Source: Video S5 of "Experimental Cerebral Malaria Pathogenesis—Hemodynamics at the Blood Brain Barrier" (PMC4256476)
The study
The authors open the skull of living, anaesthetised young CBA/CaJ mice and film small blood vessels in the brain cortex by confocal intravital microscopy. They compare mice infected with Plasmodium berghei ANKA (a model of cerebral malaria), mice infected with P. yoelii 17XL (high parasite load without neurological signs), and uninfected mice.

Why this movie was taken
It is the uninfected control for the blood flow recordings. Evans blue, injected into the bloodstream, fills the vessel lumen and is shown in red. Blood cells are not labelled and show up as dark shapes against the dye; fast-moving cells are distorted into streaks because the confocal scan is slow relative to the flow. The caption refers to a cortical postcapillary venule, but nothing in the frames marks which vessel it is. Single panel, 50 frames; the printed clock runs from 0 to 79.87 s, so about 1.6 s per frame. Scale bar 20 µm.

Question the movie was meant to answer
How do blood cells move through these vessels in an uninfected mouse, and what part of the vessel width does the flow use?

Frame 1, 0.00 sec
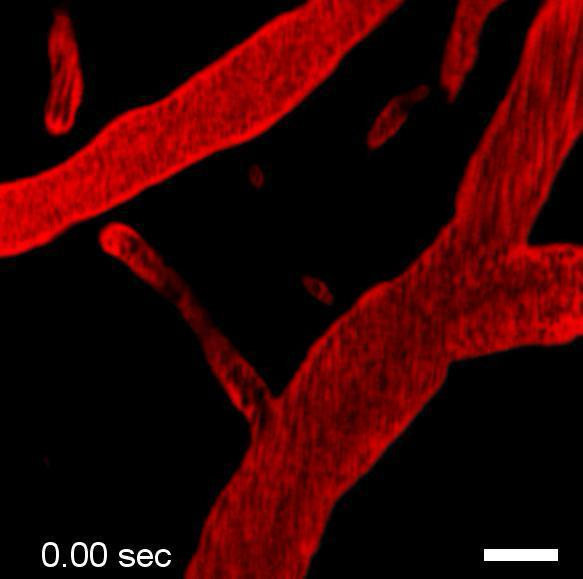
These are small blood vessels on the cortex of a living, uninfected mouse. Endothelial cells joined by tight junctions line them and form the blood-brain barrier, and Evans blue, which binds largely to plasma albumin, marks the plasma inside. The unlabelled blood cells, mostly erythrocytes, exclude the dye. Capillaries normally deliver blood to postcapillary venules, where flow slows and leukocytes can adhere if the endothelium is activated. In cerebral malaria, such adherent cells can narrow the channel left for blood, so this control asks how much of the width healthy flow uses.

At the start, the vessels look open and perfused. Dye reaches both walls of the wide trunk, roughly 30 µm across, and of its two large branches, and fine dark streaks cross nearly the whole lumen, as expected of erythrocytes moving fast relative to the scan. The thin brighter margin along some walls is probably a cell-poor plasma layer. No large rounded dark cell indents the wall, and the surrounding tissue stays dark, so there is no obvious leak. In the thin side vessel joining the trunk, about capillary calibre, dark cells are more distinct, suggesting slower passage. The branching fits a venous confluence, but one frame cannot establish flow direction or vessel identity.

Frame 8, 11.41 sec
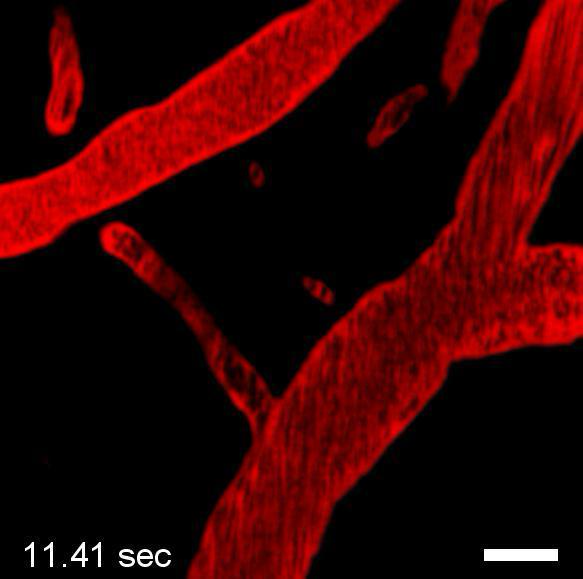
Blood keeps flowing through unchanged vessels. Over these 11 seconds the streaks in the trunk and upper branch are redrawn from one frame to the next and still span nearly the whole lumen, while the walls hold their calibre. This means erythrocytes are replaced faster than the roughly 1.6 s sampling can follow, so individual cells cannot be tracked to give speed or direction. The small vessels show the passage best: in the isolated segment beyond the upper vessel a dark patch almost 4 µm across, at 1.63 s, has broken up by the next sample, and the tiny profile nearest the upper vessel fills with dye at 3.26 s and then darkens again. Both fit cells passing with plasma between them.

No cell stays fixed at a wall across the interval, which argues against firm adhesion here, as expected for resting endothelium. The right-hand branch has carried rounder dark shapes since the start. They could be blood cells, but one appearance does not show attachment. The tissue outside remains dark, giving no sign of dye leakage. One caution on my earlier note: the distinct cells in the thin side vessel may partly reflect its angle to the scan, not just slower flow.

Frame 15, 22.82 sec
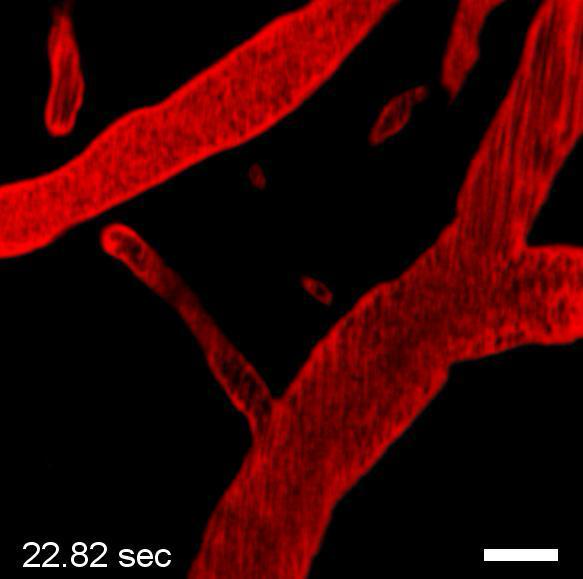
Flow remains steady and uses almost the whole lumen: over these 11 seconds erythrocytes keep reaching close to both walls of the trunk and its branches, with no persistent cell-free pocket or narrowed channel. The rounder shapes I flagged in the right-hand branch were passing cells, since their pattern is already different 1.6 s later and keeps changing. Their rounder look probably reflects that branch's angle to the scan. The trunk streaks also run steeper than the vessel axis, so they mix cell motion with scanning and should not be read as cell paths.

In the small profiles and thin side vessel, dark cells keep rearranging, so capillary-calibre vessels remain perfused without lasting plugs. Wall calibre holds and the tissue stays dark, again giving no sign of constriction, swelling or leakage. The separate upper vessel shows a finer, more even grain, perhaps because of faster flow or fewer cells; whether it is arterial cannot be decided here.

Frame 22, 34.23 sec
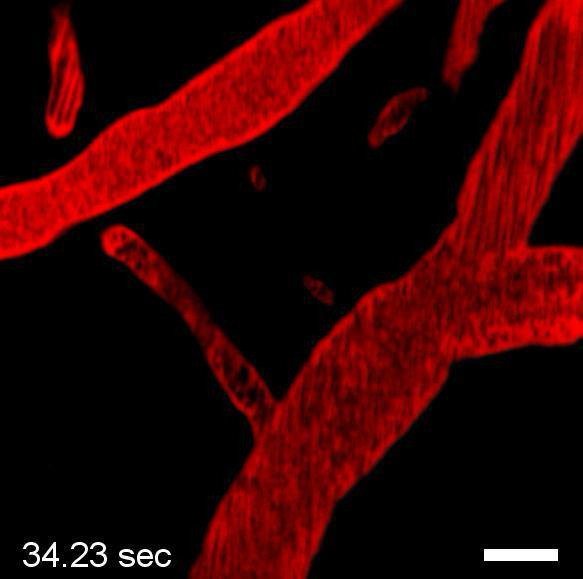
Flow stays in the same steady state, and erythrocytes still reach close to both walls of the trunk and upper branch. Their streaks are redrawn at each sample while the calibre holds, so there is no sign of adhesion narrowing the channel after 34 seconds.

The cells are not spread evenly, however. Averaged over this interval, the right-hand branch carries two cell-rich lanes, separated by a plasma-rich band in mid-lumen and bordered by a broader one along its lower wall, away from the fork. Small dark cells enter that wall band and change between samples, so erythrocytes are sparser there, not excluded. In microchannel networks a two-peaked profile like this was probably due to poor mixing where two streams join (PMC6941945), so this branch may itself be fed by a confluence out of view. This refines my "whole lumen" reading: flow uses nearly the full width, but cell density varies across it.

The upper branch is more changeable: at 32.6 s plasma brightened its fork side beside a cell-rich half, and by 34 s the contrast had gone. In the thin side vessel, dark cells near the mouth keep rearranging, so they look like passing cells, not a plug. The tissue remains free of visible dye.

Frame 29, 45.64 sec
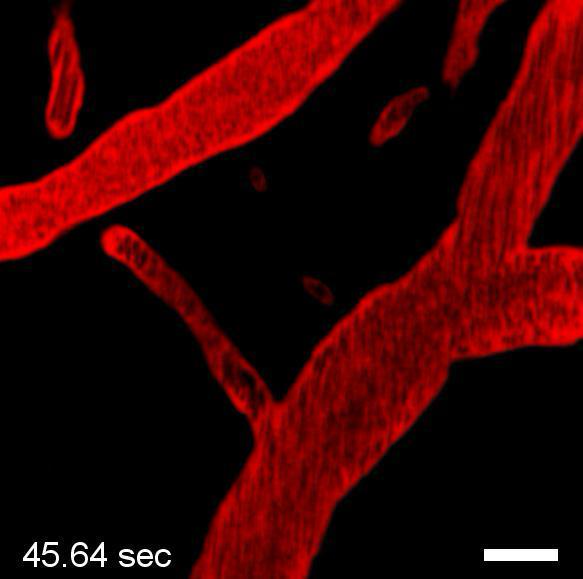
Flow continues at steady calibre, but red cell supply fluctuates locally from second to second. In the upper branch, plasma-rich and cell-rich strips lay side by side at about 37 to 39 s, with brighter plasma near the fork. They had evened out by 40.75 s, and the fork side brightened again at 42 s. This was probably a passing unevenness in hematocrit or speed, since no wall moved inward and nothing dark stayed behind.

The layers in the right-hand branch persist. Its lower band varies between about 1.4 and 1.85 times the brightness of the main cell-rich lane without a trend, and dark cells lie close to the lower wall near the mouth. Erythrocytes therefore enter this zone in varying numbers.

The smallest profiles alternate between a dye-filled lumen, as at 37 s, and a dark centre with a thin plasma rim, as now, consistent with erythrocytes passing with plasma gaps between them. The isolated segment beyond the upper vessel does the same: plasma nearly filled it at 35.86 s, dark cells occupied it at 37 and 39 s, and it had cleared by 40.75 s. Dark shapes recur near the mouth of the thin side vessel, but in changing arrangements, so I still see no plug. No leakage is visible.

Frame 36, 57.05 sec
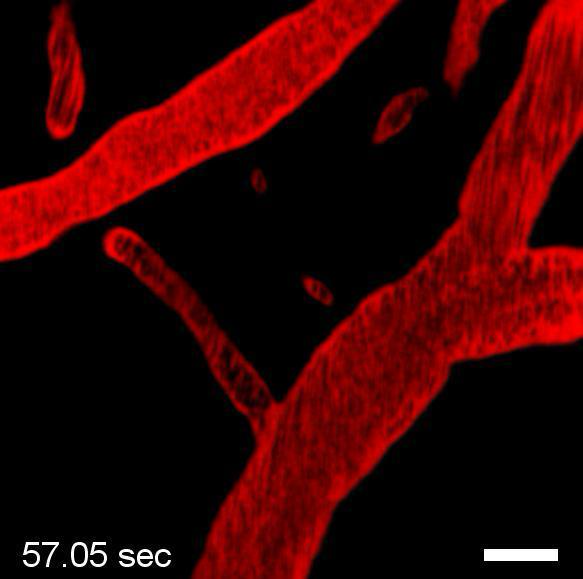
Perfusion stays steady, and the unevenness in red cell supply now looks like a recurring feature of normal flow. In the upper branch, a plasma-rich strip reappears on the side nearest the fork from about 50 s and is strongest at 54 s, next to a darker, cell-rich strip, and both are redrawn at each sample. The right-hand branch keeps its bright band along the lower wall, and small dark cells still enter it, so it is probably a cell-poor layer set upstream.

At the fork, the streaky pattern of the upper branch meets the grainier one of the right-hand branch with little sign of mixing. In the time-averaged pattern a plasma-rich wedge sits at the fork tip, and the right-hand branch's main cell-rich lane curves on into the trunk as a separate lane. Laminar streams running side by side would look like this. Simulated junctions form a cell-free region where two streams join (PMC4735796), so the wedge favours branches feeding the trunk, as in a venule, without proving direction.

The far end of the thin side vessel showed few distinct dark cells at 48.9 s and contains them again at 55 to 57 s, and a tiny profile filled briefly with dye at 52 s. Both fit passing erythrocytes separated by plasma gaps. I see no lasting attachment, narrowing or leakage.

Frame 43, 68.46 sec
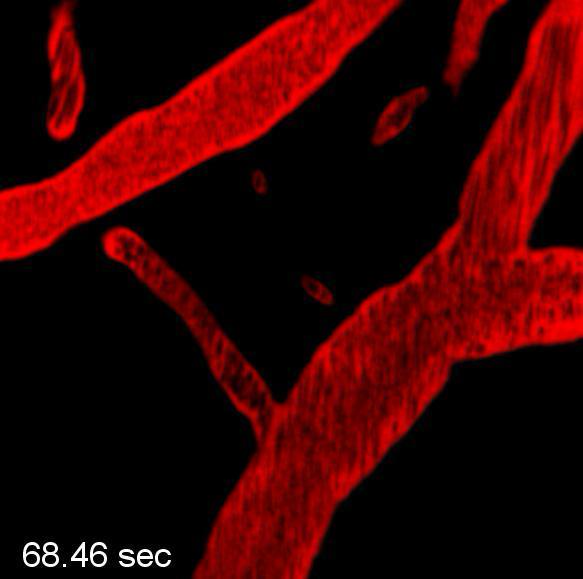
Flow continues in the same steady state, with the red cell supply still fluctuating inside vessels of constant calibre. In the upper branch, a dark, cell-rich patch lay just above the fork at 58.68 s and had dispersed by the next sample. By now a plasma-rich strip again runs along the fork side. A patch cleared within 1.6 s was carried in the stream, not attached to endothelium.

Rounded dark cells in the right-hand branch were most abundant at 65 to 67 s and are back to their usual amount now. Some sit in its plasma-rich lower band near the mouth. They were arranged differently 1.6 s earlier, so red cells still use this margin.

The middle of the thin side vessel, narrow and blurred at the start, has become brighter and wider, from about 5 to more than 6 µm, and cells can now be made out along more of its length. A slight change of focus is the likeliest reason, since cells became clearer without any step in flow. A small dilation, for example by relaxing pericytes, cannot be excluded. I see no plug, wall-bound cell or leakage.

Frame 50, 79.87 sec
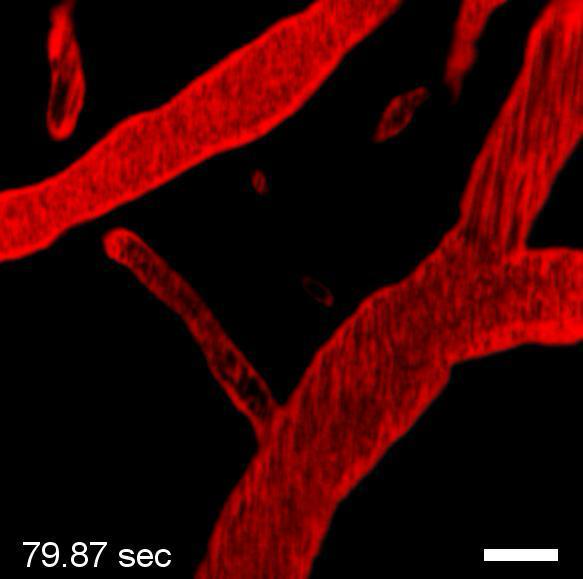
Healthy flow stays steady to the end: erythrocytes keep passing close to both walls, calibre holds, and no cell remains bound where it would narrow the channel. In the right-hand branch, dark cells cover about 7 to 11 percent of the lumen from sample to sample with no lasting change in their size, and the lower band stays plasma-rich. The layers have therefore persisted while the cells within them were replaced.

The tiniest profiles show capillary supply most clearly. One fills with plasma at 75 s, almost loses its dye at 76.6 s, then regains it, as expected when erythrocytes pass in single file. The profile nearest the trunk ends as a faint plasma rim, probably around a red cell, but the movie stops before it clears. In the isolated segment beyond the upper vessel, a dark patch at 71.7 s had cleared by the next sample. A larger one, about 5 µm across, appears in the last frame, probably another passing group of cells.

Over 80 s, this plane shows no lasting plug or visible leakage, though brief leukocyte contacts could be missed without a label.

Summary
Endothelium-lined cortical vessels carry dye-filled plasma and unlabelled blood cells, mostly erythrocytes, through open channels. From 0 to 79.87 s the trunk (about 33 µm), its branches and the separate upper vessel (about 20 µm) hold their calibre while the cell pattern is redrawn at nearly every sample, so cells are replaced faster than the roughly 1.6 s sampling can follow. Red cell supply is uneven: plasma-rich strips come and go on the fork side of the upper branch (32.6, 37 to 39, 50 to 54 and 68 s), and a cell-rich patch above the fork at 58.68 s disperses by the next sample. The right-hand branch keeps two cell-rich lanes and a plasma-rich band along its lower wall throughout. The smallest profiles alternate between plasma and dark cells, with near loss of dye at 76.6 s and recovery afterwards, probably as erythrocytes pass singly. The thin side vessel's middle looks wider and clearer with time, probably through a slight focus change. No lasting plug or wall-bound cell appears, and the tissue shows no visible dye leakage, although its displayed background is black and faint leakage would be missed. The layering favours branches feeding the trunk, as in a venule, but direction and vessel identity remain unproven.

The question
The movie answers this partly. It clearly shows that, in this plane, uninfected flow uses nearly the full vessel width: the cell pattern keeps changing to within about 2 µm of both trunk walls, and streaks reach close to both walls at 0, 22.82, 45.64, 57.05 and 79.87 s, without lasting narrowing. By contrast, in the paper's Video S1 of a mouse with cerebral malaria, moving cells keep to a central core about 20 µm wide between dye-filled margins holding arrested leukocytes. Cell density here still varies across the width, as the right-hand branch shows. How the cells move is answered only qualitatively: they pass continuously and quickly, but speed cannot be measured because cells cannot be followed between samples. One plane in one animal, without leukocyte labels, cannot exclude brief adhesion.

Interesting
First, the right-hand branch's layers last the whole 80 s while their cells are replaced, and its main cell-rich lane continues into the trunk. Poor mixing after an upstream confluence could cause this, as proposed for microchannel networks (PMC6941945). I am confident of the layers, less so of the cause; labelled erythrocytes filmed in three dimensions, including the upstream junction, would test it.

Second, plasma-rich strips recur in the upper branch without wall movement, and its fork side is brighter on average. Tributaries may deliver fluctuating hematocrit, or speed may vary. I am fairly sure of the strips but unsure of the source; fast line scans across the tributaries would separate cell number from speed.

Third, the isolated vessel near the upper left repeatedly darkens and clears: dark patches at 1.6, 16, 20, 37 to 39, 59 and 72 s were each dispersed within one or two samples, and plasma nearly filled it at 36 s. The largest patch, at 79.87 s, is probably another passing group of erythrocytes, but the movie ends before it clears. A leukocyte cannot be excluded; faster recording with leukocyte and erythrocyte labels would distinguish them.

